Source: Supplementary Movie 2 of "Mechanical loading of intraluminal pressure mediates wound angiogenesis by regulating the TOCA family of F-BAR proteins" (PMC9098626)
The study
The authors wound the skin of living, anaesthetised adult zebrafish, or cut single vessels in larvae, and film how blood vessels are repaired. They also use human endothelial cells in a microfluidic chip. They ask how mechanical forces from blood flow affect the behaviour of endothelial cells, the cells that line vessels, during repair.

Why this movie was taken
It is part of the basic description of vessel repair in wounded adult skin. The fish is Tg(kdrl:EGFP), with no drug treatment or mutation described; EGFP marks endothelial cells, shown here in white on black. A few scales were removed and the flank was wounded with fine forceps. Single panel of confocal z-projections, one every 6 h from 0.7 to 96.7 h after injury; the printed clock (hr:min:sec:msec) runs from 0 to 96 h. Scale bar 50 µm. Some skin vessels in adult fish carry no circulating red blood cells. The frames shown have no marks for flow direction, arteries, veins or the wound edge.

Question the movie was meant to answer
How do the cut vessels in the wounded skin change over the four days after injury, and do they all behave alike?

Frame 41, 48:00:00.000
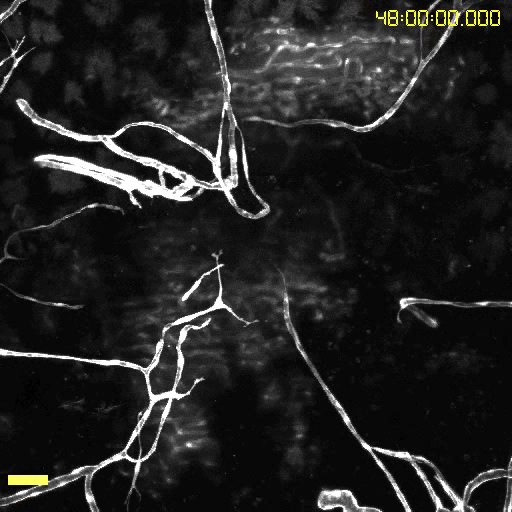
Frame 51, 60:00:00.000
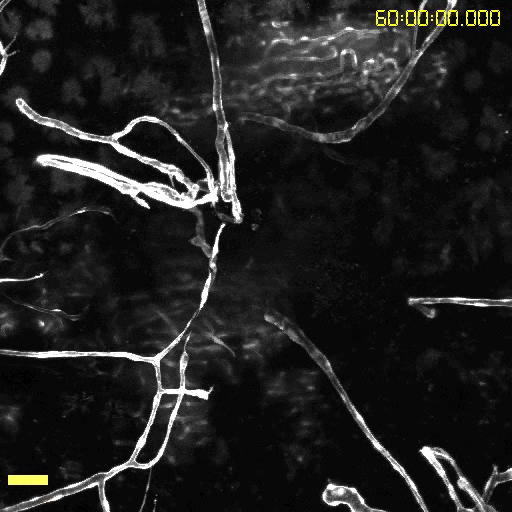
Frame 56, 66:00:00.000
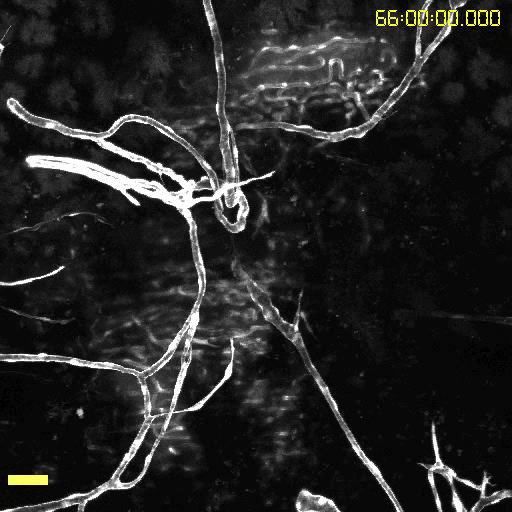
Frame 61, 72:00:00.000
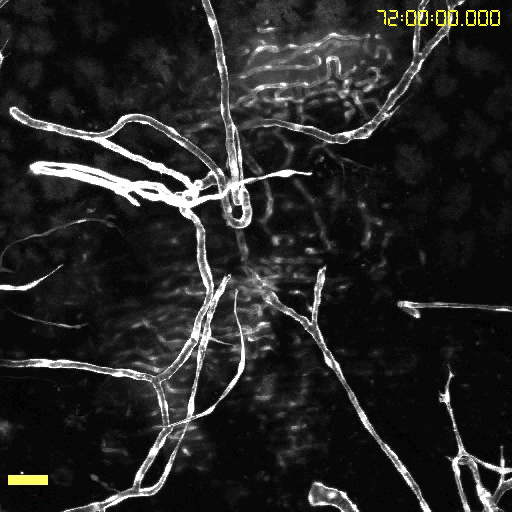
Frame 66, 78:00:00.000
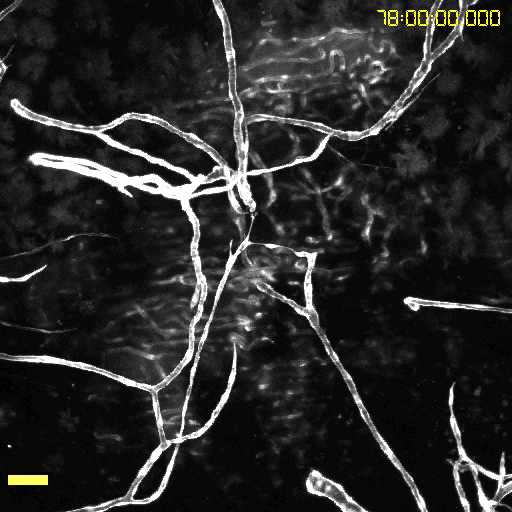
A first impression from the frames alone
A blunted, widened tip starts sprouting again, partly from its side wall. Seen: at 54-60 h the slender vessel loses length and ends in a wide, dim, blunt tip. By 66 h it advances again with a faint tip and has a new spiky branch behind the old end, which lengthens by 72 h. A wide blunt end is therefore not a permanent arrested state. Inference: transient inflation may halt the tip until pressure falls, or the sprouting site may move back to a less stretched wall.

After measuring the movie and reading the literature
Widened vessel grows a side branch
In one healing fish-skin wound, one regrowing vessel widened and then grew a side branch that joined the network; whether its tip had really stopped or shrunk back cannot be told from pictures taken six hours apart, and nothing here tests whether pressure was involved.

What cannot be tested comes first. There is no tracer, no depth data and no image between 6 h steps, so pressure, stretch and true tip arrest remain open. The record is one vessel in one fish over four time points (each image is repeated five times).

During skin repair this slender vessel enters the wound from the lower right. In Fig. 1a the authors put a blue arrowhead beside its tip at 49 h, marking it downstream from flow. It is thus not one of the upstream stumps that the paper calls expanded and rounded.

Two parts of the observation hold in this vessel. It widens: the distal limb from about 6 um at 42 h to 12.5 at 60 h, and the stalk from about 6 to 9 um. Paired walls suggest an opening lumen (inference). And a new side branch stands behind the old end at 66 h, is longer at 72 h, meets a neighbouring sprout by 78 h and is a large conduit from 84 h.

The stop and the blunt end are not secure. At 54 h a streak lies where the tip had been at 48 h, and at 60 h the end is narrower than the bulge behind it. A neighbouring vessel vanishes at 66 h and returns, so loss from view does happen. But it vanishes at another time, the gap at 54 h shows no ridge, and nothing clear continues the vessel at 60 h. Real retraction stays at about 30%.

Pressure release is not supported, though not excluded. No narrowing was seen before the branch; the limb narrowed to 7 px only at 72 h, and its 66 h width is uncertain because the deep plexus lies behind it. In Movie 1 one station of a stalled vessel did narrow around its restart, which leans the other way, but pixels saturate and the view changes. A less stretched sprouting site fits the position of the fork and nothing more.

None of five other movies shows the full sequence. The nearest known result is the source paper itself, with sprouting from existing vessels in another wound and chip branches restarting on pressure release. Lumenised leading cells and Y forks with one limb pruned are known elsewhere. What remains is a single unmarked example of a widened vessel that branches: ordinary and of low interest.

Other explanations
(1) True retraction, perhaps with a shed fragment, then an ordinary side branch: about 30%. For: no ridge in the gap; another sprout fragment looks detached at 54 h. Against: streak at the old tip place.
(2) Transient inflation halts the tip until pressure falls: about 8%, untested. For: limb narrows to 7 px by 72 h, after the branch is seen; chip branches restart on pressure release; in Movie 1 the upper station goes 3 to 9 px during the stall and 4-5 px after restart, though pixels saturate, the view changes and the lower station stays wide. Against: no narrowing seen before branching; downstream label; paper reports downstream morphology not significantly changed by flow (larval vessels). A fall inside the 6 h gap cannot be seen.
(3) Sprouting site moves to a less stretched wall: about 7%, untested. For: fork lies between wide limb and narrower stalk. Against: no stretch measurement; a local cue would do the same.
(4) Separate overlapping vessel: about 5%. Against: stays joined at the fork in later images.

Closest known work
PMC9098626 (opened; source, nearest): same fish; sprouting from existing vessels in another wound and chip restart after pressure release. Left as new: only the unmarked history of this one vessel at 54-72 h, without a mechanism.
PMC11006894 (opened passages): lumenised enlarged tip cells start a lumenised sprout in larval zebrafish veins. Differs: no wound, no branch behind a stalled end.
PMC3795766 (opened passages): new sprout makes a Y, one limb later pruned. Differs: embryo eye; here the old limb is dim and bent but not seen to detach.
PMC6028026 (opened passages): wound sprouting, anastomosis, later regression. Differs: no diameter or side-branch timing in passages read.
PMC5114582 (abstract only): lateral branching control by BMP/Notch.

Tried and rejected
First automatic width script: noisy, lumen-broken, failed path at 36 h; replaced by hand-placed segments. Registration: software error, then patches disagreed, so true tip movement could not be separated from tissue shift. Row profiles for a dim vessel joining the old tip to the upper loop were dominated by other vessels; not claimed. Movie 1: fixed-threshold widths suggested narrowing at restart; relative thresholds give narrowing at one station only, with saturated pixels; not claimed for or against, but listed under rival 2. My earlier probability for the depth reading was lowered (70% to 50%) after recounting results against it.

